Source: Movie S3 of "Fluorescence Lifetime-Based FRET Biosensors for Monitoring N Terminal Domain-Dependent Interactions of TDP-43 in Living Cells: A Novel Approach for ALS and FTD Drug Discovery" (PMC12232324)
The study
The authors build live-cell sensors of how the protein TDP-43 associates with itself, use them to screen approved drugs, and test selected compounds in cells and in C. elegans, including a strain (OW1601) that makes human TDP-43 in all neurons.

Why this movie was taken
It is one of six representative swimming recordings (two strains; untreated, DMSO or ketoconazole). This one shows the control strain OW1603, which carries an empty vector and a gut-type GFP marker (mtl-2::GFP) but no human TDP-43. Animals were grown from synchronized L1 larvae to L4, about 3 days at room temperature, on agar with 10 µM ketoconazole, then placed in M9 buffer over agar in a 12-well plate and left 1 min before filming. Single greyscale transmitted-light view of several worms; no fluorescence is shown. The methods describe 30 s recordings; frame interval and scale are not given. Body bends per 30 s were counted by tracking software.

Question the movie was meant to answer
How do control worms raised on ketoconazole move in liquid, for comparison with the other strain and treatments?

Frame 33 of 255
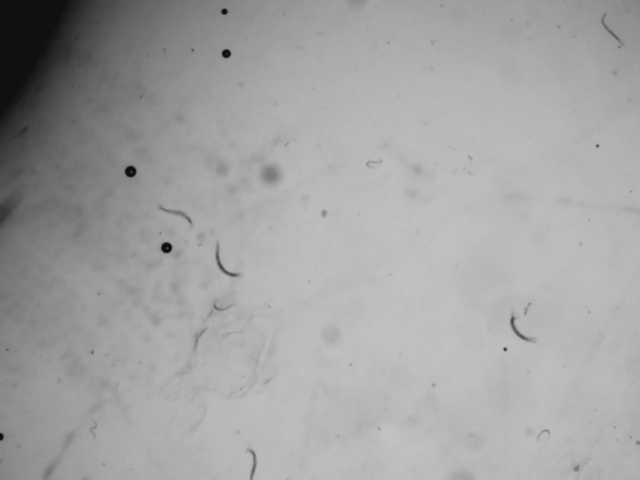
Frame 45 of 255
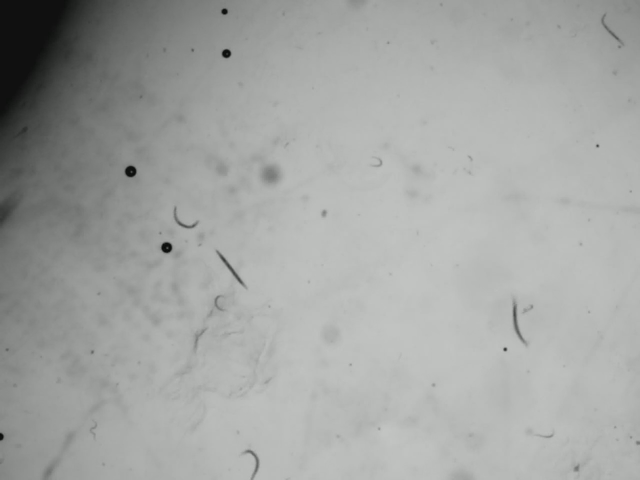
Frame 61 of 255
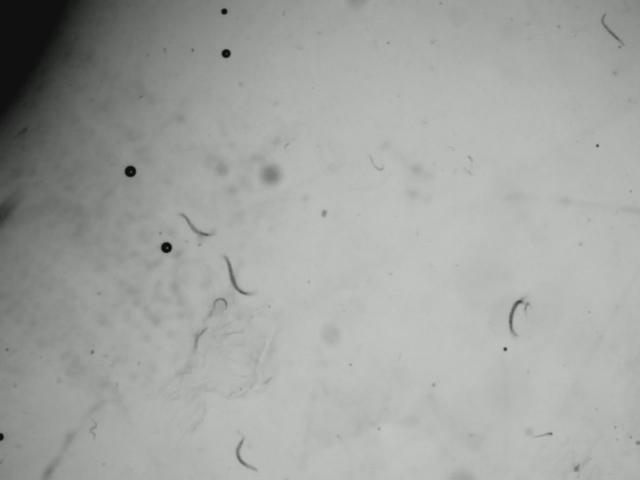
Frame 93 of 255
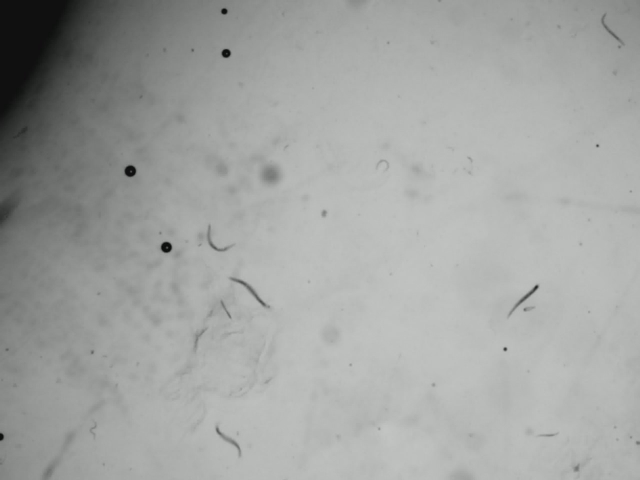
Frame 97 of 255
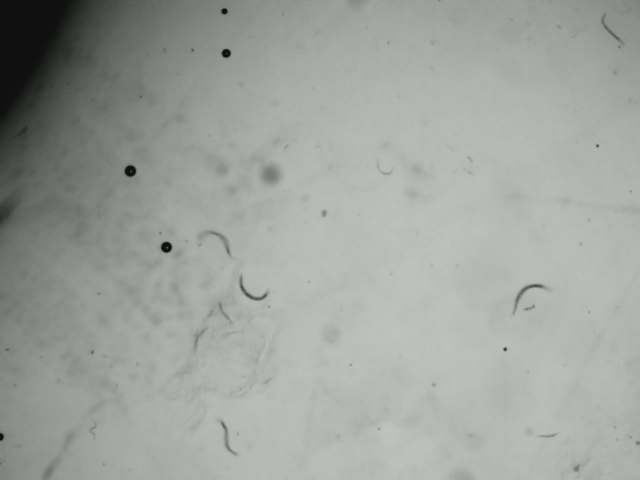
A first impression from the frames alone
The isolated worm's heading turns steadily toward its favoured bend side, tracing an arc of roughly half a turn or more. Seen: the dark end taken as leading points up and away at about frame 30, along the vertical axis at 51-59, diagonally at 93-146, sideways at 189-204, and downward by 240-255. Turning is always in one sense, and the deep Cs (22, 44, 73, 97, 124, 167, 218) are concave toward the inside of that turn. The notes explained the missing opposite stroke mainly by body roll. Roll alone, with symmetric strokes, does not readily predict steady in-plane turning, so a real dorsal-ventral asymmetry in drive or stroke shape deserves reconsideration. Inference: the animal may alternate an in-plane stroke with a partly out-of-plane one, a three-dimensional asymmetric gait. The central worm keeps a nearly constant heading over the same period. A wall, a flow or a torque from tilt could also turn it.

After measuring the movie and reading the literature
A worm swims in an arc, bending lopsidedly
One control worm turned about 200 degrees in one direction while swimming, making a deep bend toward the inside of the turn once per cycle, and between these bends its image shortened and its front end darkened, as if that end tipped out of the picture plane.

First, what cannot be tested or came out against the idea. There is no depth information, no view of dorsal and ventral sides, and only one worm with this gait (1 of 22 clean forward tracks). Its direction of travel, unlike its body heading, does not follow its bend bias from window to window (r=0.15). The link between bend and heading disappears at thresholds that can merge a nearby larva with the worm. About 17 frames were probably skipped.

What is seen is still clear. The worm's heading turns about 200 degrees clockwise after frame 30, at all eight thresholds tried, in 21 of 23 cycles, with no single jump dominating. It is not steady: it nearly stops around frames 81-130 and is fastest near the beginning and end. The worm moves along its own axis and the central worm holds its heading, so being carried by fluid is unlikely.

The first reader asked whether turning scales with the left-right bias. At thresholds from 22 to 40 it does (r=0.75-0.97), and it does per cycle (r=0.78); none of 185 time-shifted controls matched it. But turning toward the favoured side is ordinary here: 10 of 21 other tracks turn fast, 9 of these 10 toward their bias, in untreated and DMSO controls and in treated TDP-43 worms. Three of the 21 turn opposite to it.

The unusual part is the stroke. This worm shows almost all its bending on one side, and in the other half of each cycle its image shortens by a fifth and its front tip darkens. None of 21 other tracks ties length to bend side this strongly, though strong front darkening alone occurs in another worm. I infer that the front end points along the optical axis then. Whether this is a head bend, a roll or both is untested, as is any dorsal-ventral difference in drive. Its bias is at least twice that of other fast turners without faster turning, so part of the asymmetry is probably projection.

The source paper reports only bend counts (Fig. 6, Methods, supplement legends). The nearest known work is 'conducting' in wild-type worms, where C-bends mix with head bends in another plane (PMC12593005). One-sided swimming is a standard score (PMC4102393). What remains new is the lasting combination with an arc in a single animal: a new case of a known kind. Two-angle filming would decide it.

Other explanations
1) Fixed body roll with symmetric strokes: 7%. For: explains weak projected bends. Against: should shrink both strokes alike; here length is tied to one bend side (r=0.60; others at most 0.23). 
2) A half-turn roll after every half-stroke, so both strokes show on one side: 10%. For: would give one-sided Cs. Against: it should about halve the apparent period; 8.7 frames here, 8.3 and 10.7 in its neighbours; but other movies run 8.4-15.1, so not excluded. 
3) Fluid flow: under 5%. Against: motion is along the body axis, and the central worm holds its heading. Static specks may be stuck to agar. Flow itself was not measured. 
4) Tilt, or torque from agar or surface contact: 20% as a contributor. For: the tipped front and the poor match of path to bend bias. Untestable without depth. 
5) Larva contact: 5% as main cause. Against: turning is slowest during close contact (81-130) and fast at 231-254 with the larva left behind. For: a larva is also near in the early fast phase. 
6) Ketoconazole: no support; fast arcs occur in untreated and DMSO controls, but this gait is one treated animal and cannot be compared by treatment.

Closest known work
PMC12593005 (opened), the nearest: 31.6% of wild-type adults swimming over agar 'conduct', mixing dorsoventral C-bends with head-dominated left-right bends that form no C, and flipping over afterwards; related there to Bilbao et al. 2018. Same: a C alternating with a head-dominated movement in another plane, in some individuals. Differs: no lasting one-sided stroke or arc in the passages read; adults not L4; flips not visible here. 
PMC4102393 CeleST (opened at passages): swim 'Asymmetry' scores bending to one side. Differs: no link to turn rate or foreshortening in the passages read. 
PMC6040744 (opened at passages): a wild-type swimmer rotates its bending plane. Differs: no one-sided arc in the passages read. 
Abstracts only: PMC4653917 (gradual curves); PMC4354980 and PMC8249298 (sperm: asymmetric planar beat gives circles). Bilbao et al. 2018 was not found in the index and not read. 
Left as new: only the persistent pairing of one-sided C, cyclic foreshortening and an arc, in one worm.

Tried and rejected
First tracking lost the worm from a wrong start point. Thresholds 10-14 gave no reliable bend/heading correlation; 22-40 did. Path direction against bend gave none. Positive bends near frames 102 and 127 are close to larva contact and are not relied on. Paralysed or clumped worms in S4 and S5 gave no usable tracks. The bottom-worm crop mostly missed it. The top S3 worm foreshortens irregularly while coiling but was not tracked. Front darkness measured ahead of the centroid separates this worm weakly (r=-0.23 here; another track -0.28), unlike darkness at the midline tip (r about 0.5), which was not measured in the others. Pooled windows are not independent, so their p values are not relied on.

